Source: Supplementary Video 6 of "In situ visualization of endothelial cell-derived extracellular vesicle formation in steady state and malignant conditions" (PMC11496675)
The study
The authors use two-photon intravital microscopy of the bone marrow in the calvarium (skull) of living, anaesthetised mice to follow the endothelial cells that line blood vessels. They study how these cells behave in healthy mice and in mice with blood cancer, and whether and how they shed cell material.

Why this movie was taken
It is one of several time-lapse examples given with the healthy (steady-state) part of the work; no treatment is stated for it. The mouse is Flk1-GFP, with GFP under the control of vegfr2 (Flk1), which marks endothelial cells. GFP (green) is generally cytoplasmic. Single panel, maximum intensity projection of a z stack (5 µm steps in the methods). Arrows in the opening frame are labelled "Cells of interest". The printed clock runs from 0.0 to 185.0 min; the paper gives 2-3 min between images for these sessions. Scale bar 20 µm (the unit is garbled in the file description).

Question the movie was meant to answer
What do the marked endothelial cells do over about three hours, in shape, position and brightness, and does any green material separate from them?

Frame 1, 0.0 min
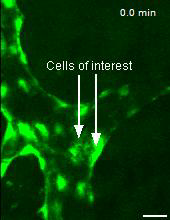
The endothelium here lines a branching marrow vessel, probably a sinusoid given its width of tens of micrometres. Its walls appear as thin, GFP-positive cytoplasmic sheets seen edge-on, thickening at cell bodies that probably hold the nuclei. Rounded cell bodies between the walls are probably endothelial cells on the vessel's roof or floor, flattened into view by the projection. Blood and the packed haematopoietic cells outside are unlabelled, so lumen and marrow both look dark.

VEGFR2 receives the VEGF signals that support endothelial survival and remodelling, but GFP reports promoter activity and the amount of cytoplasm, not receptor signalling. Marrow sinusoids are known to be thin and permeable, letting blood cells cross. The experiment asks whether their lining cells stay fixed or reshape, move and shed cytoplasm in a healthy animal.

The two marked neighbours already differ. One is a compact, bright body at least 25 µm long, tapering into the wall as an anchored lining cell would; the arrowhead hides part of its other end. The other is dimmer, ragged and mottled, with faint patchy signal reaching toward its compact neighbour. It may be spread thin, ruffling, or already breaking up; one time point cannot separate these, nor show whether the patches are detached.

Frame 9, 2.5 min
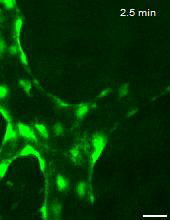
The vessel lining holds its layout over these 2.5 minutes: the wall sheets and most cell bodies keep their positions, as expected of cells anchored to their neighbours. The compact marked cell is club-shaped now that its blunt, wide end is uncovered. Its opposite end narrows into a thin process that reads as nearly continuous along the wall to a small GFP-filled swelling, about 55 µm in all. That swelling was already present, so the cell has probably not grown toward it; a slight shift in imaging depth could reveal the link. It may be the cell's own far end or part of a neighbour.

The ragged cell keeps a bright core while its patches rearrange, with streaks beside the club-shaped cell. It looks fainter, but a steady cell nearby dims by about as much, so this is not evidence that cytoplasm was lost. Ruffling or thin moving extensions could rearrange the patches within minutes, as could early fragmentation. No piece can yet be followed separating, so shedding is unproven.

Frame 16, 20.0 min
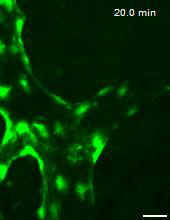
The ragged marked cell is losing its compact form. Its bright core persists to about 7.5 min, is diffuse by 12.5 min, and by 20 min is a broken ring of small patches, roughly 15 µm across, around a dim centre. Its peaks fall by over a third, but its mean signal falls only about a quarter, as does the marrow background, which fits cytoplasm spreading into folds, blebs or a thin perforated sheet better than cytoplasm leaving. Early fragmentation remains possible. The patches stay clustered and none can be followed leaving, so shedding remains unproven.

Other lining cells also reshape while the vessel's layout holds. Near the branch point, a broad angular cell gathers into a rounded body about 11 µm wide with a slender tail, clear from about 12.5 min, suggesting cytoplasm drawn inward while one end stays attached. The club-shaped cell develops a waist, and its process dims near the body as the distal swelling fades into a thin strand; retraction, thinning or a small depth shift could explain this. Elsewhere the wall stays continuous, so this is local remodelling rather than general vessel breakdown.

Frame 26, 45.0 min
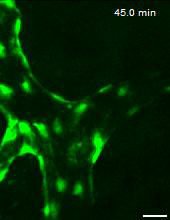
The ragged marked cell neither recovers its compact form nor disappears. Its ring of patches blurs into faint haze by 25 min, then a dim mottled crescent shows in the same place at 45 min. Debris loose in the bloodstream should have washed away within minutes, so this material is probably still anchored, as thin perforated cytoplasm or adherent fragments. The cell dims by about a fifth over the interval, but the marrow background does too, so its lower brightness does not show that it lost cytoplasm.

At the branch point, a smooth band of wall changes gradually, mostly after about 27 min, into a thinner strand leading to a broad angular body beside the rounded cell, probably as cytoplasm is redistributed along the wall. By 32.5 min a bead a few micrometres wide stands out beside the upper wall, but it stays put, so it could be a bleb or fold rather than a shed piece. The club-shaped cell keeps its waist and faint process, and the lining remains organised.

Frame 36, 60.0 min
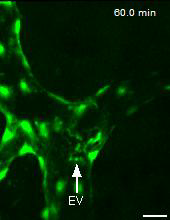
Both marked cells now remodel abruptly after a fairly quiet 45 minutes. The ragged cell changes first: its patches brighten into a ragged ring by 47.5 min, while the club-shaped cell is still smooth. By 50 min the club extends ragged lobes toward its neighbour. Within the next 2.5 min its waist opens into a cleft, leaving a folded upper lobe and a tapered lower body. By 60 min the upper part is an open loop of strands, while the lower body has become compact and still tapers into the wall process. Such speed suggests actomyosin-driven protrusion and contraction, although two overlapping cells pulling apart would look similar. The lining cell on the opposite wall also grows a short hooked process by 57.5–60 min.

The ragged cell briefly gathers into a bright body about 8 µm across at 50 min, then breaks into faint patches and, by 60 min, chains of small beads and threads. The authors label a row of these "EV", for extracellular vesicles. Apoptotic cells disassemble through blebs and beaded protrusions (PMC12401683), but a living cell could also bleb, and no death marker is shown. Shedding is now more plausible, though beads on thin tethers remain possible and none is seen drifting away. Other lining cells mostly hold position, so whole-field motion cannot explain the change.

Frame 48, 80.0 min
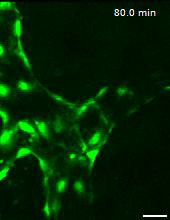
The endothelium is pulling scattered cytoplasm back into compact bodies and strands. The upper half of the club-shaped cell remains a loop at 65 min, fills in by 70 min and is a solid oval about 12 µm long by 80 min, so the open loop was reversible, not cell breakup. The lower body becomes triangular, its corners drawn into processes as if under tension. The two halves now look like separate cells, favouring my earlier alternative of two overlapping neighbours, though a thin link could be missed.

From about 72.5 min thin strands link the region of these bodies with the lining cell on the opposite wall, outlining a dark space about 20 µm across. One strand runs from that cell's tail to the triangular body, along a border already faint at 57.5 min, so it need not have come from the bead chains. The space could be a side branch in section, a tissue pillar, or an unlabelled cell such as a megakaryocyte, whose protrusions sinusoidal endothelium can engulf (PMC8063926). One bead persists from 65 min, brightening to about 4 µm across with almost no drift: a tethered bleb or a stuck fragment, not yet proven shed. Small beads also appear beside an elongated lining cell near the inner bend at 80 min. Sharper focus may contribute to these late details.

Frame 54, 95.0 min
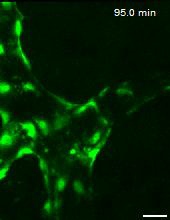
Fine speckling now appears around several lining cells, so cytoplasmic fragmentation or blebbing is no longer confined to the marked pair. The thin strand reaching the triangular body lasts until about 85 min, then gives way at 87.5 min to a cloud of specks between that body and the persistent bead. The gathering I described at 80 min was therefore temporary. The bead itself now creeps about 4 µm toward the opposite wall in 15 min while neighbouring bodies barely shift, far too slowly for blood flow, as a tethered or adherent body might. From 87.5 min, a large bright cell farther along the vessel also gains a mottled fringe. A compact cell near the opposite wall pushes out a small lobe, turns ragged by 92.5 min and has faint specks beside it at 95 min, while its body remains.

The triangular body meanwhile lengthens along the wall, probably by spreading along its attachment, and the far rim of the dark space thickens into a small cell-like body by 95 min. A small new dot, clear by 90 min and apparently isolated, stays put for several minutes, which fits an adherent vesicle or a bleb on an unseen tether. The near-simultaneous onset could partly reflect a depth shift, and no fragment is seen detaching and travelling away.

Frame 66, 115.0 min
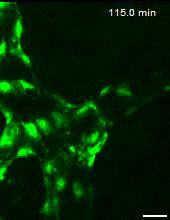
The specks beside the triangular body keep changing without clearing, which suggests cytoplasm that is still attached or stuck rather than debris carried off by blood. The cloud, labelled "EVs" again at 97.5 min, coarsens into a few beads by 100–105 min, then becomes finer beads against the cell by 115 min, where image jitter exaggerates their mesh-like texture. The persistent bead creeps only another 2 µm or so; at 4–5 µm it is large for most vesicles but within the 1–5 µm range of apoptotic bodies (PMC12401683), though attachment is equally possible. Of two isolated dots, one fades at 100 min and is gone by 105 min while the other remains. The first may have been released, retracted or left focus.

The triangular body first lengthens, but its tapering end becomes a blunt segment about 10 µm long by 110 min, nearly separated by a notch, probably through contraction along the wall. The elongated cell near the inner bend turns ragged with adjacent specks, then gathers into a rounded body by 115 min. Far along the upper wall, a smooth band thins and bends, then extends a side process with a small bead beside it. These cells reshape at different times, so a single depth shift cannot explain them all.

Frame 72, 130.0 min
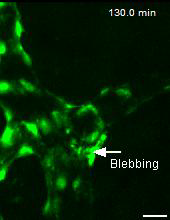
The marked endothelial cell keeps producing and rearranging fine cytoplasmic material at its surface while its main body survives. The mesh beside it spreads toward the persistent bead by 122.5 min, then resolves into threads converging on the body at 127.5 min and short strands at 130 min, which favours attached processes for at least part of it. The authors call this "Blebbing", in which pressure pushes membrane off the actin cortex. In other cells a bleb swells within about 30 s and retracts over 1–2 min (PMC4632591), too fast to follow here. A rounded knob also forms at the body's upper end from about 125 min, while the notched segment rejoins.

The arched cell on the opposite wall, a thin side body and the oval cell now curve around most of the dark space, still about 20 µm across, as if moulded around something unlabelled or lining a side branch in section. The persistent bead shrinks from 117.5 min and breaks into specks, so it was not a stable large vesicle. The isolated dot brightens from 122.5 min without moving, fitting a tethered swelling or a depth change. Near the inner bend, the rounded cell stays compact until 125 min, then turns diffuse within five minutes, probably respreading or losing cytoplasm.

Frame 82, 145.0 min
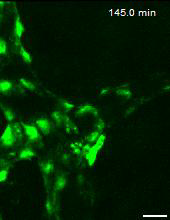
The marked cell's fringe first gathers, then breaks into beads, while the cell body consolidates. The threads merge into a speckled mesh by 132.5 min and a thicker mass by 137.5 min, still bridged to the body. Beads emerge at 140 min, and by 145 min a cluster about 9 µm across lies beyond a narrow dark gap. This is the clearest hint of separation so far, but dim tethers could be missed and the cluster has not drifted off. The knob has merged into a thicker bar about 27 µm long, and the body's brightly filled area grows by roughly a third from 132.5 min, probably as cytoplasm returns to it; a depth shift alone is less likely because most other cells do not grow with it.

The "isolated" dot gains a neighbour by 140 min; at 145 min both lie at the end of a faint process from the cell above, favouring tethered swellings. Near the inner bend, the diffuse cell regathers from 137.5 min, so it had not simply lost its cytoplasm. A small lower cell dims within 2.5 min and stays faint while other cells brighten, so retraction, thinning or a depth change is possible.

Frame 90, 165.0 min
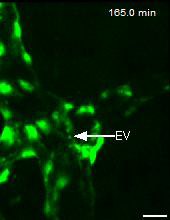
The marked endothelial cell takes most of its beaded fringe back into continuity with its body, so the gap I flagged at 145 min did not mark lasting separation. The beads form a bridging strand by 152.5 min and a web by 157.5 min, then condense by 165 min into a thick arm beside the bar. Retracting blebs or drawn-in processes would look like this; re-fusion of free vesicles is less likely.

The oval cell, once the upper half of the club, loses its compact form: it dims by about a third and narrows by 162.5 min into a strip along the side of the dark space, through spreading, cytoplasm loss or a depth change. The arched cell above shortens into a two-lobed body, mostly in the last 2.5 min, and draws away from that strip, so the rim of the dark space opens.

The swellings on the faint process above brighten into a small ring by 157.5 min, then fade into a smoother strand by 162.5–165 min, again favouring attached cytoplasm. A dot about 3 µm wide, labelled "EV", now sits between that strand and the arm's tip. Either could be its source, and one frame cannot exclude a thin tether. Thin threads down the wall below the marked cell also become clearer.

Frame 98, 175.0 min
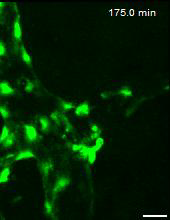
The dot labelled "EV" now behaves more like a mobile particle, though it still may not be free. It moves about 5 µm away from the marked cell's arm in 10 min, in small steps, while the nearby cell bodies barely shift; this assumes it is the same dot throughout. That is far slower than blood flow. It also stays about 6–8 µm from the strand's tip, at nearly the same distance at 175 min as at 165 min, so it could be swinging on an unseen tether or creeping along the wall. By 172.5 min a second bead forms at that tip, still touching it, making the strand a plausible source.

The marked cell rounds up its arm tip and the end of its bar into smooth knobs by 175 min, probably blebbing or retraction. Beside it, the dim strip left by the oval cell draws into two brighter knobs from 167.5 min, so its material had not simply been lost. The two-lobed cell above gathers into one compact body. An oval cell by the opposite wall shrinks to a narrow remnant by 172.5 min beside a faint, hollow outline, through retraction, cytoplasm loss or a depth change.

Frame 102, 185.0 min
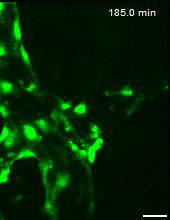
The marked endothelial cell fragments its reabsorbed fringe again, so the cytoplasm keeps cycling between compact arm and beads. The arm breaks up by 177.5 min, and at 180 min a bead about 5 µm wide stands across a narrow gap from the body. By 182.5 min beads form a chain, still reaching back toward the bar at 185 min, while the bar becomes a smooth, compact body. Contraction of a beaded process or blebbing could explain this; scission is possible, but no bead travels off. The two knobs beside the bar join into one lobed mass.

The dot labelled "EV" stops moving at 175 min, holds its place until 180 min and is lost from it by 182.5 min. It may have been released, left focus or joined the beads.

The cell by the opposite wall that had shrunk to a remnant opens by 177.5 min into a crescent with its rim curving around a dark space 6–8 µm across, perhaps moulded by an unlabelled blood cell. Its shrinkage was therefore at least partly a change of shape. After three hours the lining remains organised; local remodelling is clear, while complete shedding is plausible but unproven.

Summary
Endothelial cells line this marrow vessel as bodies linked by thin cytoplasmic sheets and processes. Over three hours the branching layout persists while individual cells repeatedly redistribute cytoplasm, probably through actomyosin contraction, protrusion and blebbing. The ragged marked cell breaks into a patchy ring by 20 min, partly regathers at 50 min, then becomes bead chains by 60 min. Its later identity is uncertain, because its material mingles with its neighbour's fringe. The club-shaped neighbour splits into two bodies between 50 and 80 min, possibly revealing two overlapping cells. From 87.5 min specks surround its lower body; they become threads by 127.5 min, a bead cluster by 145 min, a thick arm by 165 min and a bead chain again by 182.5 min. The lower body survives, forming a bar by 145 min and a smooth, compact shape by 185 min. The upper body is an oval until about 145 min, fades to a strip by 162.5 min and regathers as a lobed mass by 185 min. Other lining cells round up, turn ragged or bend at different times, so remodelling is local and asynchronous.

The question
The movie answers partly. It clearly shows shape change: the club at 0 min, a triangular body with specks and a separate oval at 95 min, a bar with beads at 145 min and a compact body at 185 min. The marked cells shift little overall; their parts move by micrometres. Early dimming is largely shared with the background, which loses about 40% by 45 min. Later the lower body's brightly filled area grows about fourfold, from 65–75 to 165–175 min, partly by taking its fringe back, then shrinks as the fringe beads again. Spreading, cytoplasm loss and depth changes cannot be fully separated. GFP-positive material does appear apart from cell bodies at 60, 95 and 145 min, but the 145-min cluster later rejoins. A 4–5 µm bead creeps several micrometres after 80 min, then shrinks and breaks up from 117.5 min. The best candidate vesicle is the dot labelled "EV" at 165 min, displaced about 5 µm by 175 min and lost by 182.5 min. Its release was never seen, so complete shedding remains unproven.

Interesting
First, the fringe beside the surviving marked cell cycles between beads and compact arm from 87.5 to 185 min. Its beads and blebs resemble apoptotic disassembly, which yields 1–5 µm bodies (PMC12401683), yet the body persists and regathers, so a reversible cytoplasmic reserve is an alternative; repeated laser exposure could also contribute. I am fairly confident of the cycling, less of its cause. Faster imaging with membrane and F-actin reporters plus an apoptosis marker would test this; photobleaching the body would show whether beads share its cytoplasm.

Second, endothelial strands and bodies outline a dark space about 20 µm across from about 72.5 min, curve around most of it by 120–157.5 min, and open by 165 min. They may be lining a side branch or pillar, or accommodating an unlabelled cell such as a megakaryocyte, whose protrusions sinusoidal endothelium can engulf (PMC8063926). A smaller case is the cell that curves around a 6–8 µm dark space from 177.5 min; it showed a similar notch on its other side at 140 min. Confidence in the cause is low; labelling megakaryocytes, leukocytes and the lumen would test it.

Third, the upper wall's thin strand loses about half its signal between 30–45 and 105–120 min, while a lining cell farther along the vessel changes little, and recovers slightly at the end. The lining may be thinning or opening locally, which could alter permeability, but a depth shift is a strong alternative. Finer z steps, a junction label and a circulating dextran would distinguish these.

